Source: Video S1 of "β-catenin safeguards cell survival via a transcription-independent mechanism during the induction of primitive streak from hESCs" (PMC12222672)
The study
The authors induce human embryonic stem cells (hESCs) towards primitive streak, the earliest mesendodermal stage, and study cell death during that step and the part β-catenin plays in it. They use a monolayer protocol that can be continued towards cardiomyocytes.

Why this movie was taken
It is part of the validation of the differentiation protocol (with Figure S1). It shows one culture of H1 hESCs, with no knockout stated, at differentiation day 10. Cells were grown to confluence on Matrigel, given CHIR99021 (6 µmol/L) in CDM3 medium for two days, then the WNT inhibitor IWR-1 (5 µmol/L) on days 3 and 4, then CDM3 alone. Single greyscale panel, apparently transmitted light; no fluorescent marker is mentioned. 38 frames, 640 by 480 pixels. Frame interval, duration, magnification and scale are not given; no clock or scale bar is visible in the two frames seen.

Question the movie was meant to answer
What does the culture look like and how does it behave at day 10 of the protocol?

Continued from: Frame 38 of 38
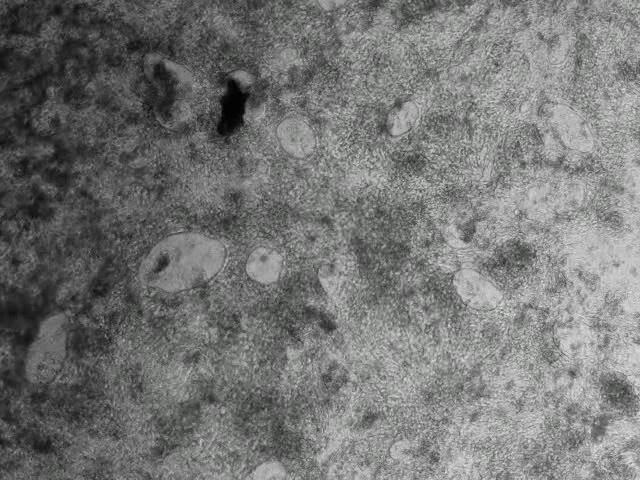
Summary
The hESC-derived sheet behaves as a mechanically connected contractile tissue crossed by a repeating band of contraction. In each cycle tissue is squeezed first at the upper right, then around the upper-middle cavity (near frames 3, 10, 16, 22, 29 and 35), then in the centre (4, 11, 17, 23, 30 and 36), then below (7, 14, 20, 27 and 33), and last at the lower left. Moving regions change area by roughly 10–17% from most stretched to most squeezed, and darken as they shrink, as bunching or thickening cells would. The band needs slightly more than one beat to cross the view, so the next enters at the upper right before the last has left. Each beat takes just over six distinct frames; longer gaps contain repeated frames (7 and 8; 23 and 24). Frames 1 and 7, and 32 and 38, nearly match, so deformation is largely elastic, with no obvious lasting remodelling.

The probable motor is calcium-triggered actin–myosin shortening in cardiomyocyte sarcomeres, with gap junctions keeping regions in step. This is the expected outcome of GSK3 inhibition followed by WNT inhibition, but sarcomeres, calcium and junctions are not visible here. Real times are unknown because no frame interval is given.

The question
The movie answers the question clearly for behaviour: at day 10 this culture is a dense, continuous sheet with rounded cavities, and it contracts repeatedly in a regular order. Frames 14–20 and 27–33 each show a full cycle. The authors describe the cells as beating cardiomyocytes, and the rhythm strongly supports functional ones, but the movie gives neither identity by marker nor yield. Beat rate cannot be stated, and no stimulation is mentioned, so spontaneous beating is likely rather than shown. One H1 culture says nothing about reproducibility, β-catenin's role or cell death during primitive streak induction.

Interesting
1. Contraction takes about a whole beat to cross the view. In paced sheets of human iPSC-derived cardiomyocytes, conduction runs at about 0.2 m/s [PMC7511828], which would cross a few millimetres in some hundredths of a second. Slow conduction through immature or patchy coupling, a calcium wave, or a fast re-entrant rhythm like those seen in rat cardiomyocyte monolayers [PMC4452796] could explain the difference. I am confident in the repeating spatial gradient, less in its direction, since sparse sampling could reverse apparent order; contraction can also follow a different path from excitation [PMC7511828]. Fast calcium or voltage imaging of a wider field, with a gap-junction blocker, would test it.

2. The far-left region hardly moves throughout. It could hold non-cardiac cells, uncoupled cardiomyocytes or well-anchored tissue. The stillness is clear; its cause is unknown. Cardiac troponin T staining of the same field, calcium imaging and traction force microscopy would separate these.

3. The cavities persist and recover their shape under repeated load. They could be tension-rounded gaps or sealed, fluid-filled spaces, perhaps left by earlier cell loss. The recovery is clear, but the origin is a guess. Confocal sections with a membrane-impermeant dye, and imaging from day 0 with a death marker, would test this.

